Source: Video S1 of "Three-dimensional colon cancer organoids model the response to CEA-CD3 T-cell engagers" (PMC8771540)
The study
The authors grow human colon cancer cells as 3D spheroids or organoids, add human T cells and bispecific antibodies that bind CEA on tumor cells and CD3 on T cells, and follow the cocultures by live confocal microscopy.

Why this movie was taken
It compares two spheroid lines and two antibodies. Rows: HT29 (low surface CEA) and LS174T (high). Columns: Ctrl (irrelevant mouse IgG1), CEA-TCB (lower CEA affinity) and CEACAM5-TCB (higher affinity). Panels may be blank for part of the file. Spheroids are red, preactivated T cells blue; green is a probe that labels nuclear DNA once cleaved by active caspase 3, an apoptosis marker. T cells can also turn green. Methods give 3D stacks every 3 min. Panels carry their own clocks (first 0 h; last visible about 12 h 58 min) and different scale bars (15, 20 or 40 µm).

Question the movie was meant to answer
Does caspase 3 activity appear in the spheroids over time, and does it differ with spheroid line and antibody?

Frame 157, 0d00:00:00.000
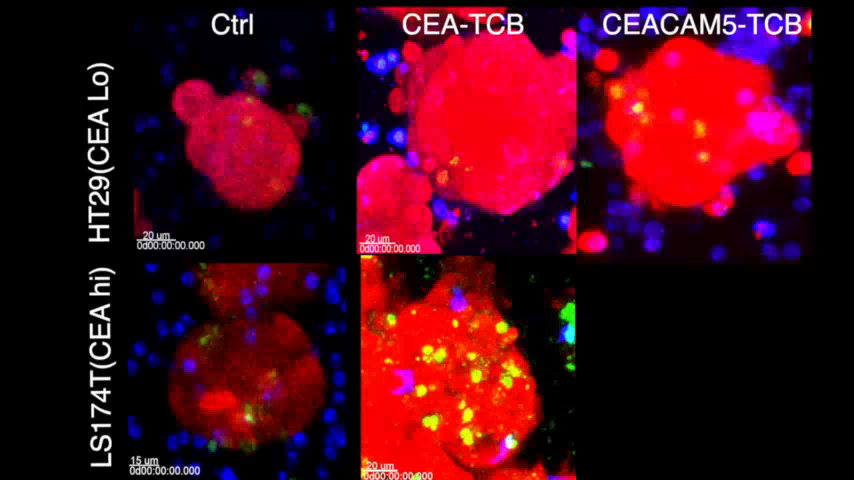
Each colon cancer spheroid is a tightly adherent ball of epithelial tumor cells, surrounded by preactivated human T cells that would mostly ignore it without a bridge. A bispecific antibody supplies one: an arm on tumor CEA and an arm on CD3 pull the membranes together and trigger the T-cell receptor complex whatever its peptide specificity. In other killing assays, the T cell then delivers perforin and granzymes, and granzyme B drives caspase 3 activation in the target; the probe reports that step by labelling nuclear DNA. The experiment asks whether killing scales with CEA density and antibody affinity.

At time zero the spheroids are still cohesive masses with mostly rounded outlines, and most T cells lie scattered as single round cells in the surrounding gel or medium, with a few over or against the tumor surface. Caspase 3 activity is sparse in both controls and in the two antibody-treated HT29 spheroids, probably background death. The LS174T spheroid with CEA-TCB already carries many caspase-positive spots, and a T cell beside it overlaps the signal. That could be early killing before recording began, prior spheroid death or a brighter display, so later change must be judged against each panel's own start. LS174T with CEACAM5-TCB is not yet shown.

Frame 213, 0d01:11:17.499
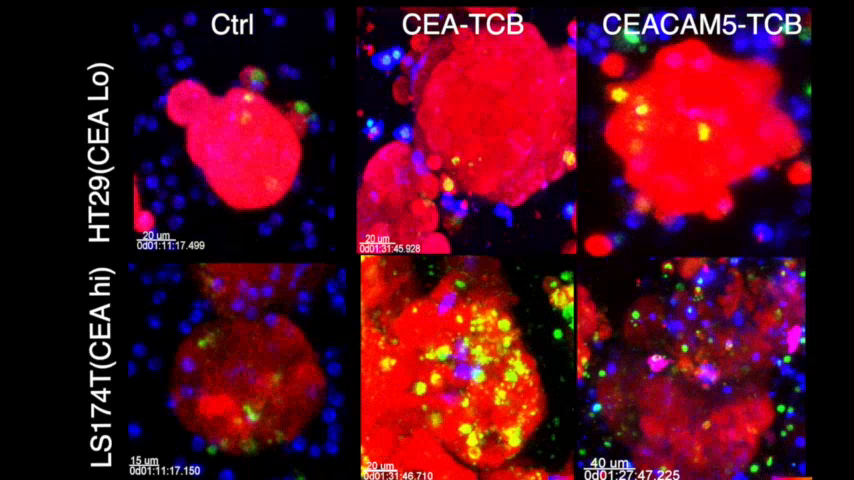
The clearest killing response is in the CEA-high LS174T spheroid with CEA-TCB. Over about 90 minutes its caspase 3-positive nuclei multiply and crowd into one lobe, while T cells change position and gather over that lobe. Further spots accumulate through the interval, so a bright display or old death alone cannot explain the rise. CEA-bridged T cells are probably delivering granzymes to neighbouring tumor cells, which fits the tens of minutes that step takes in other assays, though a projection cannot show whether the T cells are inside or on top.

LS174T with CEACAM5-TCB, now visible, already has many T cells over a patchy, lobed mass. Its caspase signal rises only modestly, and many positive spots lie outside the tumor, so some may be dying T cells or shed fragments.

HT29 with CEACAM5-TCB becomes more knobbly, but caspase activity stays sparse with either antibody. Both controls stay intact with few positive cells, so T cells alone trigger little killing so far.

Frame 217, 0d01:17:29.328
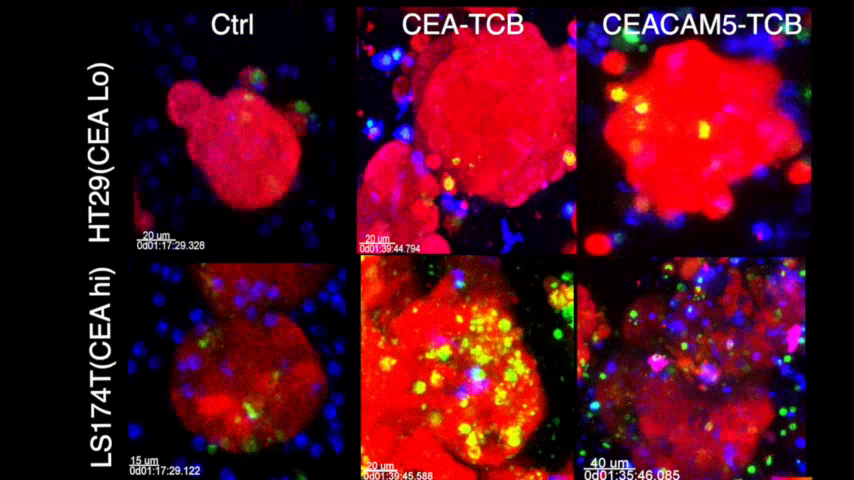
Little new killing is visible over these six to eight minutes, but the T cells keep moving. In LS174T with CEA-TCB, T cells shift position over the lobe already full of caspase 3-positive nuclei, while most of those nuclei stay put and their number hardly changes. The T cells there are therefore not all locked in long, stationary contacts. They may be searching the tumor surface or moving between targets, though individual cells cannot be followed securely at this frame spacing. Beside HT29 with CEA-TCB, a T cell in the surrounding space takes on a stretched, branched shape, as crawling T cells do, so T cells there remain motile even though the spheroid shows little caspase activity.

The HT29 control did not lose cells: tumor and T-cell signals fade together and partly return within minutes, in the same outline, which points to focus or illumination. The LS174T control and both CEACAM5-TCB spheroids show no clear caspase rise.

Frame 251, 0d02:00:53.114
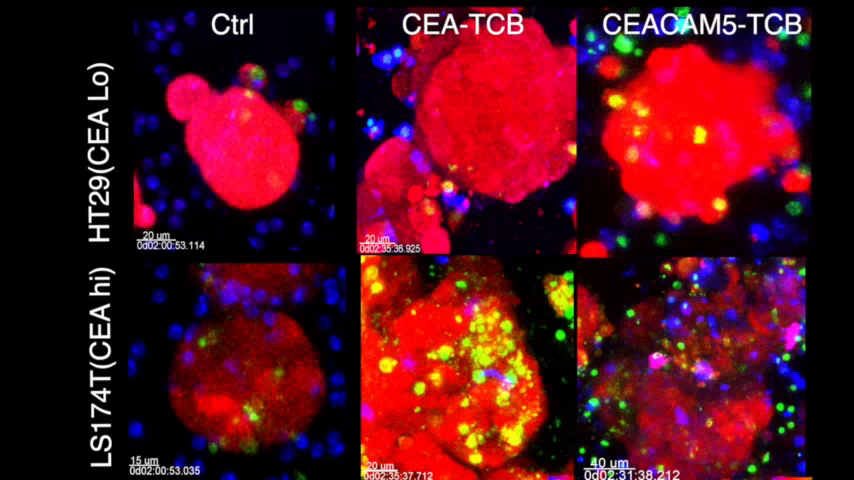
Killing in LS174T with CEA-TCB now spreads beyond its first focus. Over about 55 minutes on that panel's clock, caspase 3-positive nuclei pack more densely in the hit lobe, and a pair brightens in tumor tissue away from it, at the opposite edge. T cells still change position, and one is stretched over the dying cluster. Mobile T cells probably engage fresh targets, although delayed death from earlier hits would look similar.

With CEACAM5-TCB, much of the new caspase signal lies around the tumors. Several round cells beside HT29 become positive, with only a few on its rim, and positive cells also increase around LS174T. Their size and position suggest T cells, perhaps undergoing activation-induced death or non-apoptotic caspase activity, but shed tumor cells remain possible.

HT29 with CEA-TCB stays largely caspase-negative, although a smaller neighbouring spheroid loosens at its edge. Both controls remain intact without a clear caspase rise; the HT29 control's recovered signal in an unchanged outline supports the earlier imaging explanation.

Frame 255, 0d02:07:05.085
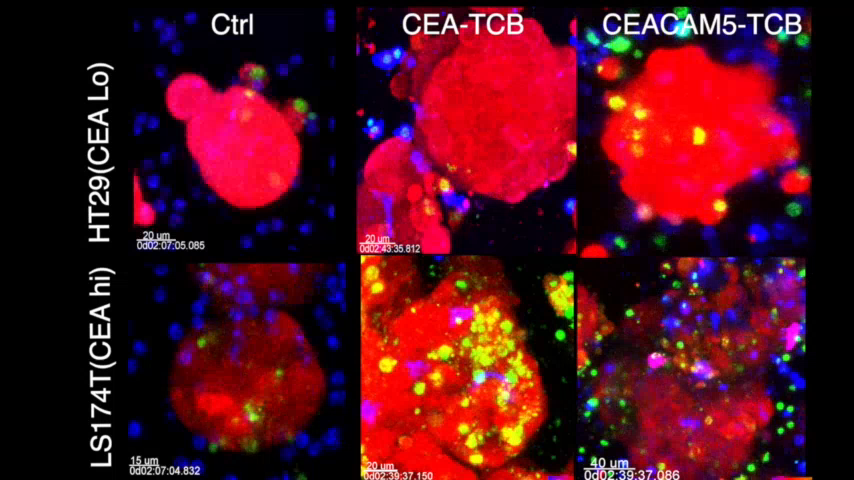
T cells are still moving over the tumors, but no clear new wave of killing follows in these four to eight minutes. On LS174T with CEA-TCB, T-cell signal appears or strengthens at several sites over tumor tissue, including the top of the dying lobe and the less affected side, while the caspase 3-positive nuclei keep nearly the same pattern. T cells therefore reach tumor beyond the main focus, but any hits made now would probably need longer to show as caspase activity. They could also be passing over without engaging.

A stretched T cell now lies across the smaller HT29 spheroid with CEA-TCB, the one loosening at its edge. Access and motility are thus not lacking there, yet the tumor beneath shows no new caspase signal. Low CEA could limit triggering, but the contact is too recent to tell.

Both CEACAM5-TCB cocultures hold steady. In the LS174T control, T cells rearrange between the two tumor masses without a caspase rise, so movement and proximity alone do not indicate killing.

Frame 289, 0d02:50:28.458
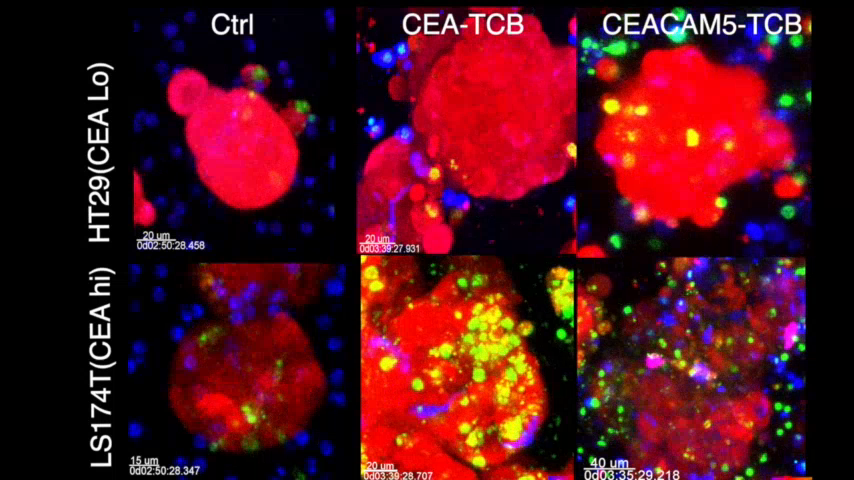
Killing in LS174T with CEA-TCB continues where it began. Over about an hour the caspase 3-positive area in the hit lobe grows by about a fifth, much the same pace as the hour before, while the less affected tumor gains only slightly. An elongated T cell comes to lie on that less affected side, another at the lobe's far edge. Cells turning positive now may carry hits delivered earlier: in other solid-tumor assays, death follows first T-cell contact by 1.8 ± 1.5 hours (PMC8410835).

HT29 with CEA-TCB gives a test of contact without death. T-cell signal comes and goes over the smaller spheroid for nearly an hour, and another T cell crosses the large one and is gone within about 15 minutes, yet neither leaves clear caspase activity. Low CEA probably gives too weak a trigger, although resistance to granzymes would look the same.

In HT29 with CEACAM5-TCB, positive spots within the tumor outline increase only slightly, while more round positive cells appear outside it. In LS174T with CEACAM5-TCB, caspase signal over the tumor grows by roughly 40%, mostly in the upper mass. In the LS174T control, T cells cluster between the masses without a clear caspase rise.

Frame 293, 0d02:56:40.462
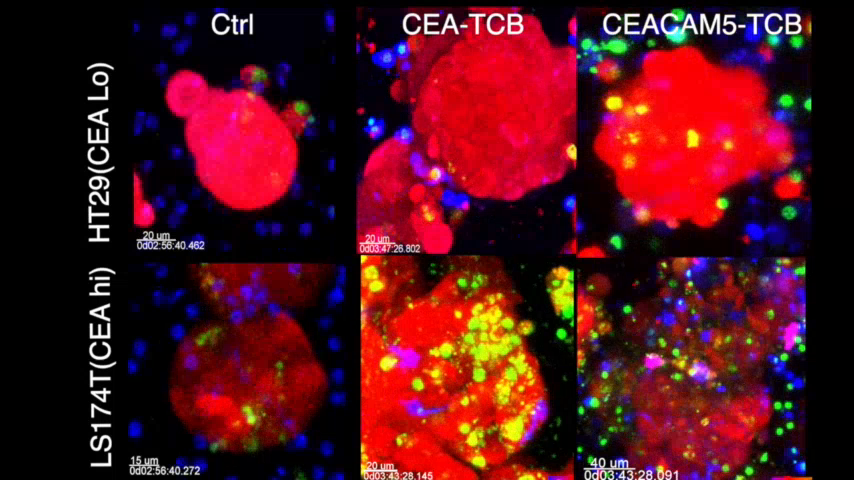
T cells over the tumors keep crawling and changing shape, but no new killing shows in these four to eight minutes. On LS174T with CEA-TCB, the T cell on the less affected side gathers into a compact, brighter body, the one at the edge of the dying lobe stretches along the rim, and a third, between them, shortens. Compacting could mean a T cell is stopping to engage a target, but turning or moving in depth would look similar. Caspase 3-positive nuclei keep their pattern.

On HT29 with CEA-TCB, the stretched T cell over the smaller spheroid swings to a new angle, then is gone within about eight minutes, leaving no clear caspase signal beneath it. That favours scanning over a stable killing contact, so the long stay noted earlier may have been successive T cells.

Both CEACAM5-TCB cocultures and the LS174T control show no clear caspase rise. The HT29 control dims and recovers in an unchanged outline, again an imaging effect.

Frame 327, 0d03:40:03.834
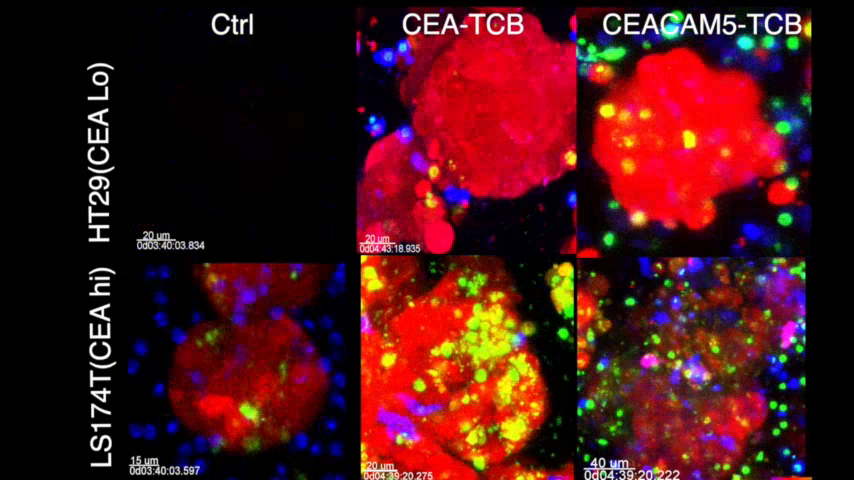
T cells keep crossing the LS174T tumor treated with CEA-TCB, while killing stays centred on the lobe already hit. Over about 56 minutes the caspase 3-positive area there grows by about an eighth and becomes more continuous toward the outer rim. T cells leave that rim, cross the dying cluster and gather with elongated bodies on the less affected side. No comparable burst of caspase activity follows there, so they may be scanning, or granzyme-driven death may still be developing.

In HT29 with CEACAM5-TCB, several caspase-positive spots lie over the tumor. A central one persists while others shift or disperse, so some may be dying tumor cells and others positive T cells on the surface. HT29 with CEA-TCB shows no clear rise, although a T cell stretches and crawls nearby.

LS174T with CEACAM5-TCB now gains steadily: caspase-positive bodies over the tumor increase from about 40 to 50, and more also lie around it. The LS174T control gains a small positive spot and another brightens, probably background death. The HT29 control stays intact through most of the interval, then loses all signals together, an imaging failure.

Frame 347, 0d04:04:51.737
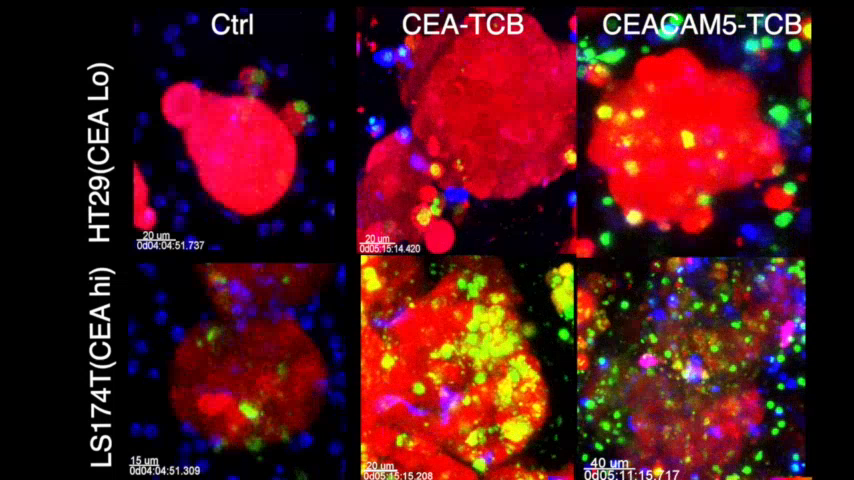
T cells on the LS174T tumor with CEA-TCB are still scanning rather than settling. Over about 36 minutes on that panel's clock, the group on the less affected side breaks up into thin, stretched or branched cells, some nearer the dying lobe. The tissue they crossed shows no matching burst of caspase activity, and positive nuclei in the hit lobe keep nearly the same pattern. This weakens the idea that their gathering marked a new killing site, although delayed death remains possible.

HT29 with CEA-TCB shows a small local change: caspase signal strengthens in a few loose cells where the two spheroids meet, close to a T cell that stays put. A T-cell hit is possible, but poorly attached tumor cells may also die on their own. Both main masses stay largely negative.

The clearest rise is in LS174T with CEACAM5-TCB, where caspase-positive bodies over the tumor increase by over a quarter in about half an hour, scattered rather than in one lobe. In HT29 with CEACAM5-TCB, the central positive spot persists and one or two appear near the edge. The HT29 control returns intact, with caspase signal mostly in small bodies at its margin, and the LS174T control is steady.

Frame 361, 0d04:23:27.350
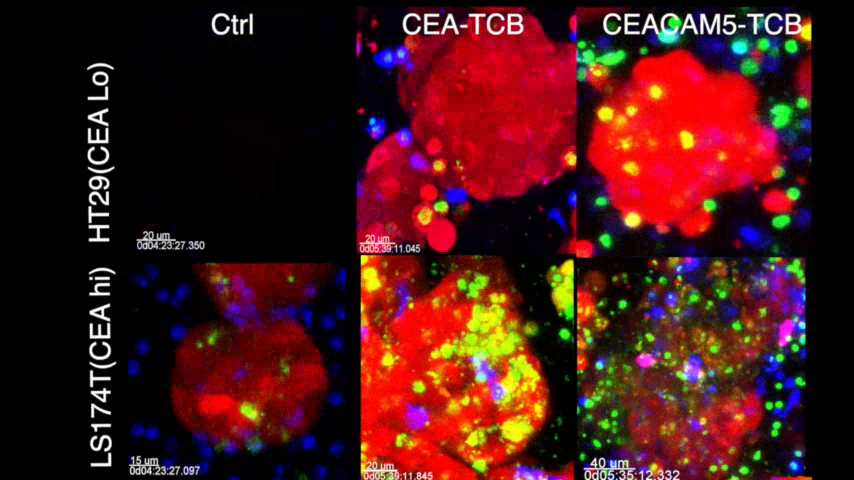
On the LS174T tumor with CEA-TCB, T cells move back into tissue already dying. Over about 24 minutes, stretched T cells on the less affected side shorten or leave, and T-cell signal appears within the hit lobe, between two groups of caspase 3-positive nuclei. Another T cell rounds up on the less affected side. The broad positive pattern holds, with a small gain that may partly be signal uncovered as T cells move off. T cells may be drawn to surviving targets, or simply wander; in other assays killer T cells also keep engaging bodies already dead (PMC8410835).

On HT29 with CEACAM5-TCB, the central caspase-positive spot stays put, while a new one appears over the upper part of the tumor, strengthens over the interval and shifts slightly. It could be a dying tumor cell, or a positive T cell or loose cell on the surface.

LS174T with CEACAM5-TCB keeps gaining scattered caspase-positive bodies. HT29 with CEA-TCB keeps its positive cells confined to the loose junction between spheroids. The LS174T control shows no clear rise. The HT29 control again loses all signals together, so it cannot be judged.

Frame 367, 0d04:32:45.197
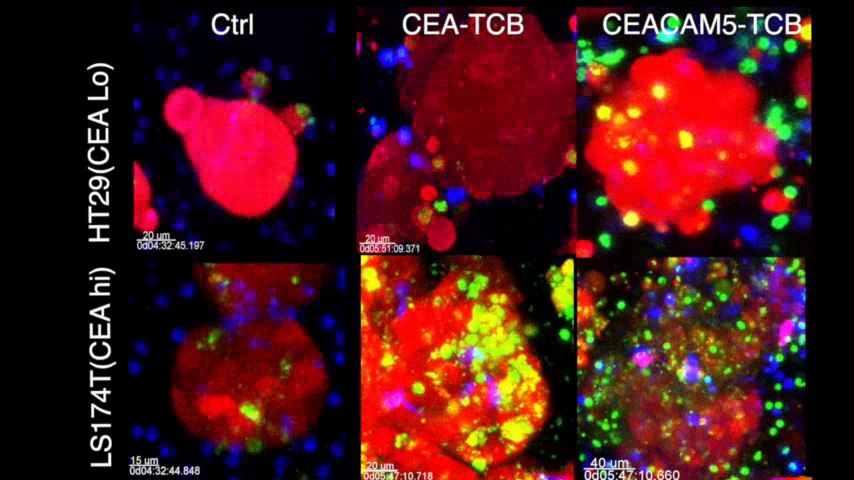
T cells on the LS174T tumor with CEA-TCB keep moving through and beside the dying lobe without adding visible death. Over about eight minutes on that panel's clock, the T cell that had rounded up on the less affected side stretches and shifts away, so its rounding was probably a brief pause or turn, not a lasting killing contact. T-cell signal inside the hit lobe thins and rearranges between caspase 3-positive nuclei that keep their pattern. Short contacts can still deliver granzymes, so delayed death is not excluded.

Beside HT29 with CEACAM5-TCB, caspase-positive bodies at one flank change shape and lie closer to the tumor edge. Some may be T cells that still move, which would fit non-lethal or early caspase activity, though drifting dying cells would look similar. Over the tumor, the central spot persists, with faint speckling near one edge.

The HT29 control returns cohesive, its caspase signal still confined to small marginal bodies, confirming that the blackout was an imaging effect. HT29 with CEA-TCB dims as a whole, so its weaker caspase signal is not a biological loss.

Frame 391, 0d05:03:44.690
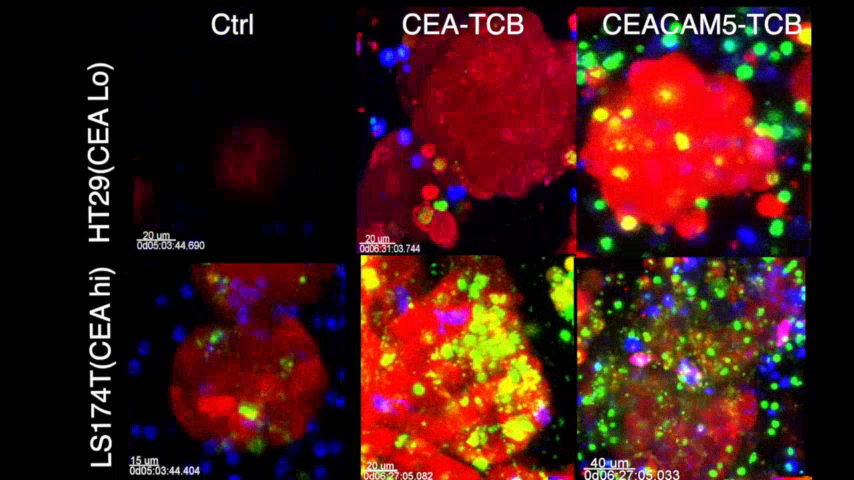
T cells on the LS174T tumor with CEA-TCB redistribute again without starting a visible new killing site. Over about 40 minutes on that panel's clock, T-cell signal inside the dying lobe thins out. It appears instead at the lobe's outer rim, where it remains detectable for nearly half an hour, and beside the lobe's upper, less affected border. Caspase 3-positive nuclei keep nearly the same pattern. The rim signal could be a longer engagement or successive T cells passing, and most reachable targets there may already be dead.

LS174T with CEACAM5-TCB follows a different course: caspase signal over its tumor rises by nearly a fifth, as scattered bodies on a growing diffuse background. In HT29 with CEACAM5-TCB, the central positive spot persists and positive spots within the outline increase from about 10 to 14. The newer upper one spreads into a broad, blurred patch, which could be a dying cell breaking up or one moving in depth. In HT29 with CEA-TCB, a small tumor body beside the caspase-positive junction cells changes from round to teardrop-shaped without becoming positive itself.

In the LS174T control, T cells bunch between the masses without a caspase rise. The HT29 control returns unchanged between imaging dropouts.

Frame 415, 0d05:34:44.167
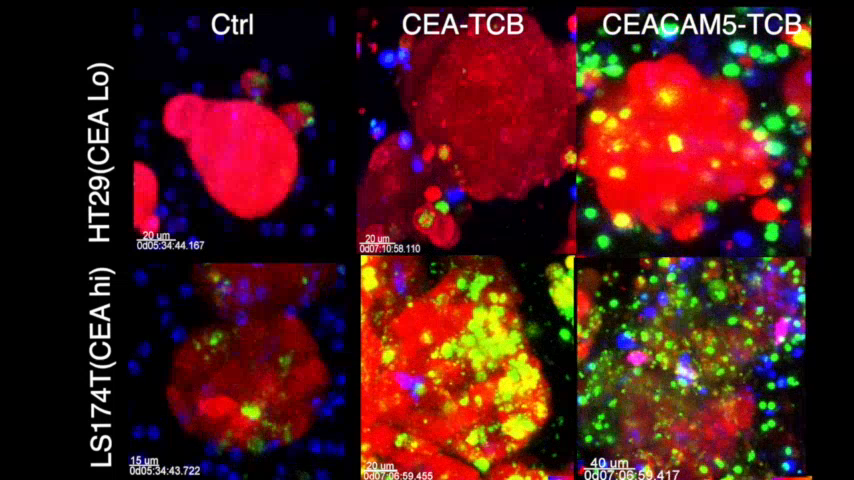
T cells keep passing over the LS174T tumor treated with CEA-TCB, and still no new killing site opens. Over about 40 minutes on that panel's clock, T cells leave the lobe's outer rim and upper border, and T-cell signal appears briefly among the dying cells. Others then come to lie on the less affected side, one with an irregular, stretched outline. Caspase 3-positive nuclei hold their pattern, so the rim stay produced no visible burst of death, even after a delay like the one seen early on. These T cells may be less able to kill by now, or the remaining tumor cells less sensitive; neither can be tested here.

In HT29 with CEACAM5-TCB, the central positive spot stays fixed, and positive spots within the tumor outline increase from about 14 to 18. Positive cells also rearrange at one flank and lie against the tumor edge, so some of the gain may be mobile or loose cells rather than fixed tumor nuclei. HT29 with CEA-TCB shows only small shifts among its junction cells.

LS174T with CEACAM5-TCB gains caspase signal slowly. Both controls show no clear rise; the HT29 control's dropouts again leave its outline unchanged.

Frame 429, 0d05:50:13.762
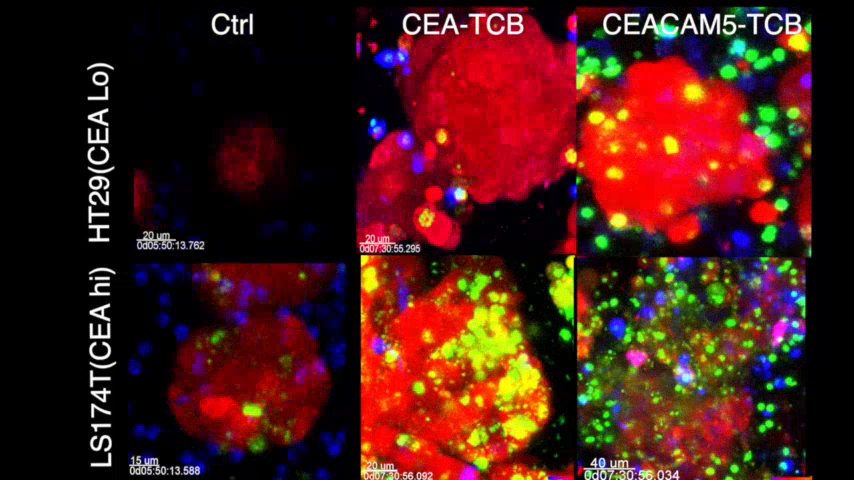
A T cell on the less affected side of the LS174T tumor with CEA-TCB visits cells that are already dying. Over about 24 minutes on that panel's clock, it leaves one caspase 3-positive nucleus, shifts toward the outer edge and comes to overlap another, staying with it for about 12 minutes. Both nuclei were positive before it arrived and keep their size, so this is not a new hit. The T cell may be pausing on a dying target, as killer T cells do with dead cells elsewhere (PMC8410835), or merely passing over it at another depth. Nuclei in the dying lobe keep their pattern.

In HT29 with CEA-TCB, a round caspase-positive junction cell moves toward the neighbouring T cell within about eight minutes, until their signals overlap. The T cell may be holding or pulling a loose dying cell, or the two merely overlap in depth. Both main masses stay negative.

In HT29 with CEACAM5-TCB, the central spot stays fixed while an upper one shifts sideways, so that one is probably mobile. In the LS174T control, T cells reach the tumor's flank without a clear caspase rise. LS174T with CEACAM5-TCB changes little in this short interval, and the HT29 control drops out again.

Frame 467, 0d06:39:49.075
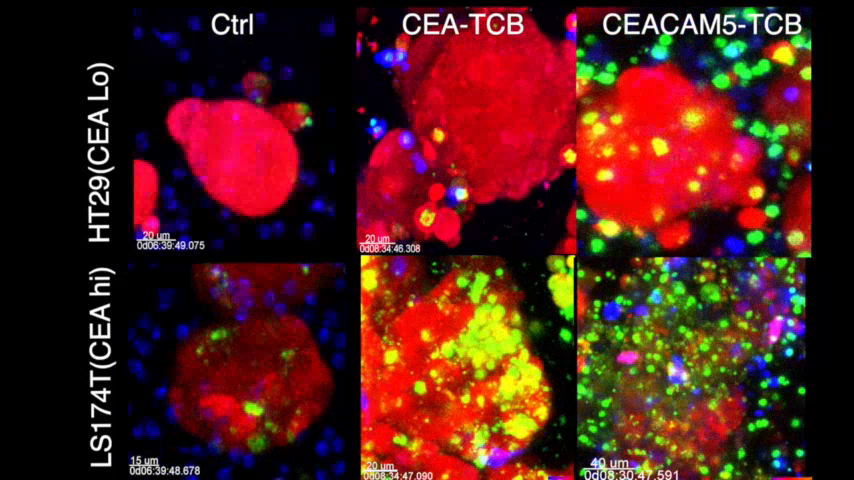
T cells on the LS174T tumor with CEA-TCB make another circuit without opening a lasting new killing site. Over about 64 minutes on that panel's clock, T cells enter the dying lobe and later appear along its outer rim, ending with an elongated T cell at its lower tip. Caspase 3-positive nuclei keep their broad pattern, and the positive area in the lobe still creeps up by a few percent. The nucleus visited earlier on the less affected side stays positive after its T cell has gone, as a dead or dying tumor nucleus would.

In HT29 with CEA-TCB, a T cell stays among the loose junction cells for about an hour, yet both main masses remain negative, so prolonged proximity is still not enough for visible killing there.

In HT29 with CEACAM5-TCB, the central spot persists and caspase signal around it grows as smaller positive spots appear and rearrange. LS174T with CEACAM5-TCB rises clearly: more positive bodies stud the tumor, and a diffuse caspase signal spreads over its lower lobe, which was nearly free of it at the start. Neither control shows a clear rise; the HT29 control returns intact after its imaging dropouts.

